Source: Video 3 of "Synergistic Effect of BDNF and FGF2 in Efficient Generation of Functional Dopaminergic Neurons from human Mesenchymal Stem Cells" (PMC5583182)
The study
The authors culture human mesenchymal stem cells (MSC) from bone marrow, adipose tissue and dental pulp, treat them with neuronal induction media containing FGF2, with or without BDNF, and compare their shape, markers and calcium signals with those of uninduced cells.

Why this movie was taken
It is the uninduced condition for dental pulp MSC (DP-MSC). Live cells were loaded with Fura red AM (10 µM), a ratiometric calcium dye, washed, and filmed on a confocal microscope at 488 and 457 nm. Baseline was recorded before 50 mM KCl was added to depolarise the cells. Single panel: green and blue signal over a grey transmitted-light-like image; the paper does not say which colour is which wavelength, so brightness in one colour is not a direct calcium reading. Recording is stated as 3 minutes; the moment of KCl addition, frame interval and scale are not given.

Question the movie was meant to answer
Does the dye signal in these cells change over the recording, including around KCl addition, and if so, when and in which cells?

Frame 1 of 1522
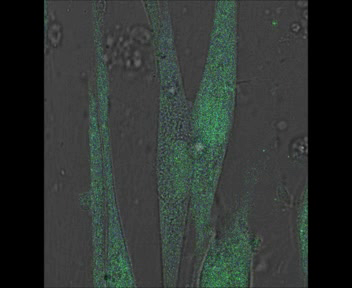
These are dental pulp mesenchymal stem cells, adherent stromal cells stretched into long spindles, several lying side by side as they commonly do in culture. Esterases inside living cells cleave Fura red AM and trap the dye, so its retention throughout the cell bodies and thin extensions suggests that their membranes are intact. In resting cells generally, plasma-membrane and ER pumps hold cytosolic calcium near 100 nM, against millimolar calcium outside and a large store in the ER. Calcium can rise through store release via IP3 receptors, store-operated entry or voltage-gated channels. The KCl tests the last route: high external potassium collapses the potassium gradient and depolarises the membrane, but calcium enters only if enough voltage-gated calcium channels are present, and undifferentiated MSC often have few.

The cells are presumably at baseline now, before KCl. Dye signal is uneven: in the touching central pair, one cell is brighter, especially around its broad middle, while its neighbour is dimmer with a faint oval that is probably the nucleus. Cell thickness, dye loading or resting calcium could each explain this. Because calcium binding lowers Fura red emission excited at 488 nm, brighter need not mean more calcium; the informative evidence will be change within each cell over time.

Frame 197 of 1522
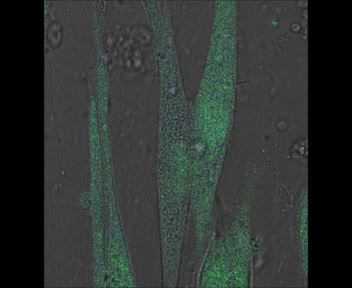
The dental pulp cells hold a steady state over this stretch, with no calcium transient distinguishable from the pixel noise. The brighter cell of the touching pair keeps its strong signal around its broad middle, its neighbour stays dim with the same faint probable nucleus, and the other spindles keep their relative brightness. In resting cells generally, such stability reflects a balance, with pumps removing calcium as fast as it leaks in from outside and from the ER. Some MSC show spontaneous IP3-driven oscillations, but none stands out here, although small or local ones could be lost in the grain.

The lasting difference between the two touching cells fits uneven dye loading or thickness better than a passing calcium rise, though a stable difference in resting calcium remains possible. The cells also keep their outlines, without retraction or swelling. Nothing marks KCl addition, so this is probably still baseline; a lack of response cannot be inferred yet.

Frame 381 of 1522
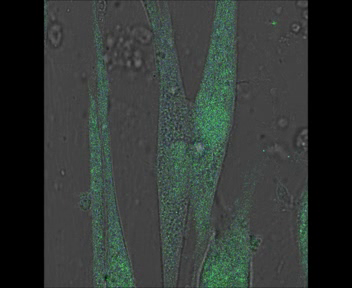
The dental pulp cells hold their baseline for most of this interval and then, probably, receive the KCl. About 39 to 41 s in (frames 331 to 346, if the frames span three minutes evenly), streaks cross the transmitted-light image, it settles about 5% brighter, and blurred material drifts past the cells. This fits a pipette or fresh solution disturbing the bath, although nothing in the frame names the solution.

The cells barely react at first. High potassium should depolarise them all within seconds of mixing, yet the mean dye signal rises only about 4% in one channel and 3% in the other by frame 381. The brighter background may account for part of that. No cell contracts and no wave spreads, so large, fast voltage-gated calcium entry is not seen so far.

The dye pattern inside the cells is unchanged. In the dim cell, a smooth, probable nucleus is slightly brighter than the mottled cytoplasm, because cleaved dye generally enters nuclei while organelles exclude much of it. The bright, rounded middle of its partner may likewise include the nucleus.

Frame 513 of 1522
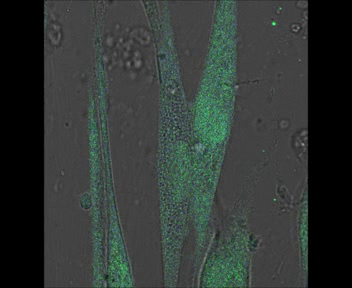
The dental pulp cells now change their dye signal slowly, beginning about 10 s after the probable KCl addition and without a step. From about frame 410 both channels climb in the touching pair: by frame 513 the bright cell's middle is up about 10% and the dim cell's probable nucleus about a quarter. The narrow spindles go the other way after a brief small rise, one falling by about a third, and the thin extension of the cell below fades.

The cell borders sharpen over the same seconds and particles outside the cells brighten, which cytosolic calcium cannot explain. A rising optical section would leave thin cells first while cutting better through thick ones, so focus drift, perhaps set off by the addition, explains most of this. Slight shrinkage from added salt could concentrate dye too.

One channel rises slightly more than the other in the bright cell, and the balance shifts the same way in the narrow spindles and the cell below. A small calcium change is therefore not excluded, but a new optical section could do the same, since cytoplasm and nucleus differ in channel balance. Large voltage-gated calcium entry is not demonstrated.

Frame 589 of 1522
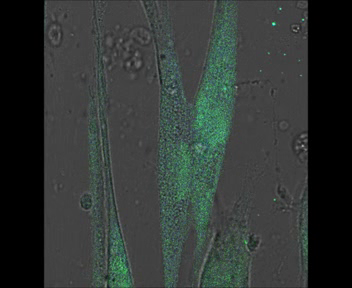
The dental pulp cells diverge further, which is hard to explain by a calcium response to a salt that reached all of them. Since frame 513 the narrow spindles have lost about half their remaining dye signal and the cell below about a third, while the touching pair are still gaining. The bright cell's middle peaks near frame 559, roughly 15 to 20% above baseline in one channel and a third above in the other, then levels off. Its dim partner's probable nucleus brightens to about one and a half times baseline, although the patch narrows toward the contact side as the mottled cytoplasm fills in.

The fading cells lie on both sides of the rising pair, so spreading KCl would not produce this order, whereas thickness would: an optical section moving up through the dish leaves the thin cells first. Particles outside the cells come into focus in turn, as they would if they sit at different heights.

Calcium binding should lower Fura red excited at 488 nm relative to 457 nm, but the fading cells lose both signals. Focus change therefore dominates, with some bleaching or dye loss possible. The cells keep their outlines, without visible swelling or retraction.

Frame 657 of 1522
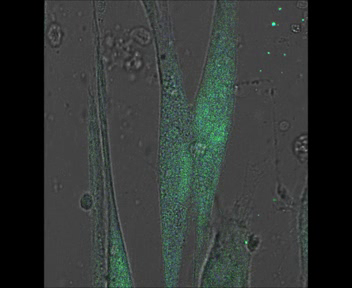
The bright dental pulp cell now loses dye signal too, gradually and without a sharp onset. Its upper arm drops by about a third and its strong zone shrinks, leaving a compact bright patch beside the granular cluster near the contact, while its lower arm holds. The dim partner does not follow: its probable nuclear patch becomes a narrow strip along the contact side but stays near its peak, and its lower arm still brightens. The narrow spindles and lower cell keep fading.

This staggered order, thin parts first and thick parts later, best fits an optical section still moving through the cells, probably upward, with bleaching or dye leakage possibly adding to the losses. The granules sharpen, which supports drift.

Both channels fall by nearly the same fraction in the bright cell's arm. A calcium change in Fura red should shift their balance, so the fading there is better explained by less dye in the section than by calcium. Cell outlines hold, with no contraction, and nearly 40 s after the probable KCl addition no clear calcium response is visible.

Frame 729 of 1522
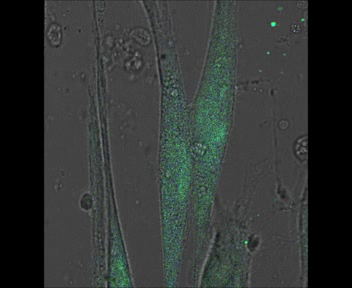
The bright dental pulp cell keeps losing dye signal gradually, and it now approaches its dim partner in brightness. Its upper arm and broad middle fade most, leaving a patch near the granular cluster. The partner does not follow: its signal on the contact side holds and looks slightly broader by the end, so the thinning of its probable nuclear patch that I described earlier has stopped or partly reversed.

Bleaching or dye leakage alone would not spare one cell this way. A focus shift could, and the granules, probably vesicles or other organelles, sharpen in the dim cell's upper arm, at the contact and faintly in the bright cell's lower arm, while particles outside the cells change unequally.

KCl probably entered the bath about 40 s before this interval. It would reach both touching cells almost together, so a calcium response this late and in one cell only would need them to differ in calcium channels. The channel balance in the bright cell changes little while it fades, which makes that less likely. No abrupt onset, spreading front or contraction appears.

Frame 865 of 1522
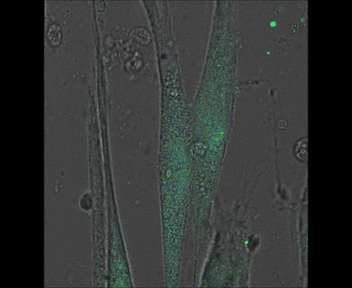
The bright dental pulp cell keeps losing diffuse dye signal gradually, and the loss now uncovers its internal layout. The broad middle, earlier the brightest zone, falls by about a third to a smooth, even oval, probably the nucleus, that is still brighter than the thin arm above it. A compact, streaky patch beside the oval's lower end fades more slowly and is now about one and a half times as bright as the oval, so it is probably juxtanuclear. In many cells the Golgi and lysosomes cluster there, and AM dyes often become trapped in such compartments; dye held there would report cytosolic calcium poorly. Thicker cytoplasm is another possibility.

The dim partner now also fades by about a quarter along the contact side, where its smooth patch blends into the mottled cytoplasm. The sparing I noted last time was therefore temporary, which weakens the case for a calcium change confined to the bright cell. Some particles outside the cells vanish while others stay bright or broaden, so continued focus drift, perhaps with bleaching, remains the best explanation. The cells keep their outlines and show no abrupt onset or spreading front, now about a minute after the probable KCl addition.

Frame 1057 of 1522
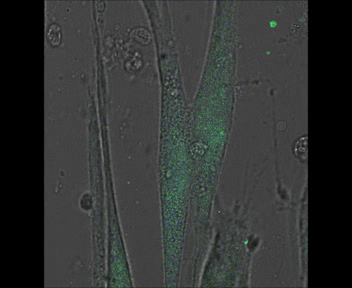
The touching dental pulp cells again show no calcium transient. They lose dye signal slowly, without a shared onset or travelling front, and now look nearly alike in brightness. In the brighter cell, the streaky juxtanuclear patch weakens unevenly, with flicker, to a small spot near the outer edge, and the probable nucleus stands out less from the cytoplasm. The partner's contact side and the cell below also dim.

If the patch were dye trapped in Golgi or lysosomes, as I suggested, its fading alongside diffuse dye would need bleaching or movement out of the optical section. A thicker region of cytoplasm leaving focus explains it equally well. Some particles outside the cells soften while others appear, supporting drift, with bleaching or dye leakage probably adding to it.

Large voltage-gated calcium entry would typically change the signal within seconds, and no such step is evident here, a minute or more after the probable KCl addition. That would fit few functional calcium channels, although an earlier small response could have been masked by the drift. The cells keep their outlines, with no visible contraction.

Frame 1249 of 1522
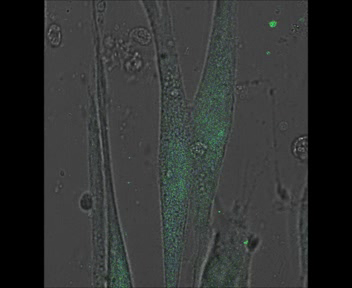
The dental pulp cells stay in a near-steady state, with only a slight further loss of dye signal and no calcium transient. The touching pair dim a little, and their small differences from moment to moment are no larger than the flicker. The partner keeps most of its signal along the contact side, and the small juxtanuclear spot in the brighter cell persists in the same place. That persistence fits a fixed dye-rich compartment or thicker cytoplasm rather than a passing calcium event.

The granular cluster and cell borders keep nearly the same sharpness, so focus drift now has less support than before; slow bleaching or dye leakage probably explains more of the remaining loss.

About four-fifths of the recording has passed, including more than 100 s since the probable KCl addition, without a sustained step shared by the cells. This would fit little voltage-gated calcium entry, though it does not rule out a small response hidden by the earlier drift. Outlines hold, without swelling or retraction.

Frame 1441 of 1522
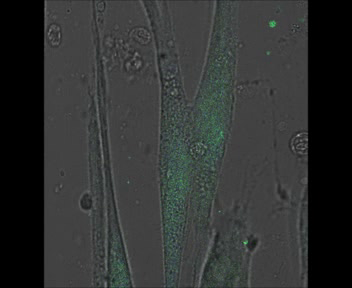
The dental pulp cells stay in their near-steady state, with no calcium transient or shared step in dye signal. The touching pair look nearly alike, and the small juxtanuclear spot in the formerly brighter cell sharpens and softens from moment to moment but returns at the same place, so this is flicker around a fixed dye-rich region rather than repeated calcium release.

The cells keep their outlines, which suggests firm adhesion, but only the touching pair and the broad base of one narrow spindle still show much dye. The thin spindle parts keep about a tenth of their starting signal, so dye retention says little about their membranes. A rounded body beside the cells shows no obvious dye and shifts slowly while fixed debris stays put, so it is probably a loosely attached, dying cell or its remains.

More than two minutes after the probable KCl addition, the absence of a sustained response would fit few functional voltage-gated calcium channels. However, small or brief responses could be hidden by noise and the earlier drift, and nothing here independently shows that the dye can report a calcium rise.

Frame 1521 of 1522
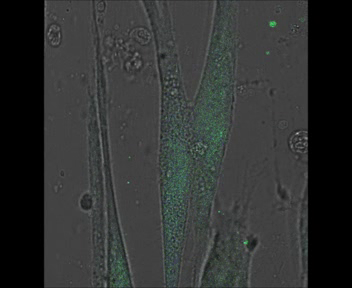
The dental pulp cells finish the recording in the same near-steady state, with no calcium transient or shared step in dye signal. The touching pair stay almost equal in brightness, and the juxtanuclear spot in the formerly brighter cell only flickers in place. The cells keep their outlines, while the rounded, dye-poor body beside them shifts slightly again, as a loosely attached cell or remnant would.

Across the whole movie, the lasting change is an uneven loss of dye signal that starts after the probable KCl addition near 40 s. The thin spindles lose about nine-tenths of it and the cell below about four-fifths; the bright cell's middle first rises, then ends at less than half of baseline, and the dim partner's lower arm ends slightly above where it began. Focus drift, with some bleaching or leakage, explains this mixture better than calcium entry.

The cells thus show no large response, as expected if they have few functional voltage-gated calcium channels. In mouse dental pulp cells, undifferentiated cells carried only small L-type currents (PMC4055132). That remains provisional: small responses could be hidden, and only a 457/488 ratio per cell at fixed focus, with a positive control such as ionomycin, would settle it.

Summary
Resting stromal cells keep cytosolic calcium low by pumping it out and into the ER. High KCl depolarises the membrane and raises calcium strongly only where enough voltage-gated calcium channels are present. Times assume the frames span three minutes evenly. For the first 39 s the spindles held a stable, uneven dye signal. KCl was probably added at about 39 to 41 s (frames 331 to 346), when the transmitted-light image streaked, stayed about 5% brighter, and blurred material drifted past; similar steps occur in some of the study's other recordings.

The dye changed only slightly at once. From about 49 s (frame 412) the touching pair brightened slowly in both channels while cell borders sharpened. The cells then peaked and faded in turn: narrow spindles and lower cell by about 54 s, the bright cell's middle near 66 s, and the dim partner between about 76 and 85 s. Thin cells on both sides went first and thick cells last, so an optical section drifting through them, probably upward, fits best. By frame 1057 loss had slowed, and the pair ended nearly equal. The narrow spindles lost about nine-tenths of their signal. Outlines held, without obvious contraction.

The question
Partly answered. The dye signal changes in every cell, and the change begins after the probable KCl addition, but it is slow, staggered over more than 30 s and opposite in neighbours. No cell shows an abrupt, sustained step. Calcium should shift the balance of the 457 and 488 nm signals, yet mostly both rise or fall together; the balance shifts by only about 6 to 9% over all cells between frames 472 and 577. In the recording captioned adipose MSC with FGF2 and BDNF, one channel rises about 2.3-fold and the other 1.6-fold, so a much larger shift can be recorded. A large KCl response is therefore not seen, while a small one is not excluded.

The condition is also uncertain. The file captioned FGF2-induced DP-MSC shows this same recording, frame for frame where compared, so one caption must be wrong and this movie cannot be safely read as the uninduced control.

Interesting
1. The channel balance shifts the same way in the bright cell, narrow spindles and lower cell soon after the probable addition (frames 412 to 550). It could be a small calcium rise, or a new section cutting a different mix of nucleus and cytoplasm. Confidence is low. Ratio z-stacks, with KCl against an equal volume of control solution and with nifedipine, would separate these.

2. A juxtanuclear spot in the brighter cell outlasts the surrounding diffuse signal (frames 729 to 1521). It may be dye trapped in Golgi or lysosomes, which would report cytosolic calcium poorly. Confidence is low to moderate, since thicker cytoplasm could look alike. Organelle markers, or gentle digitonin to release cytosolic dye, would separate these.

3. A granular cluster persists at the cell contact (frames 1 to 1521), and similar granules appear in the partner's upper arm as they come into focus. They could be lysosomes, lipid droplets or, at the contact, debris on the surface. Confidence in their identity is low. LysoTracker, a lipid dye and a membrane stain in z-stacks would distinguish them.

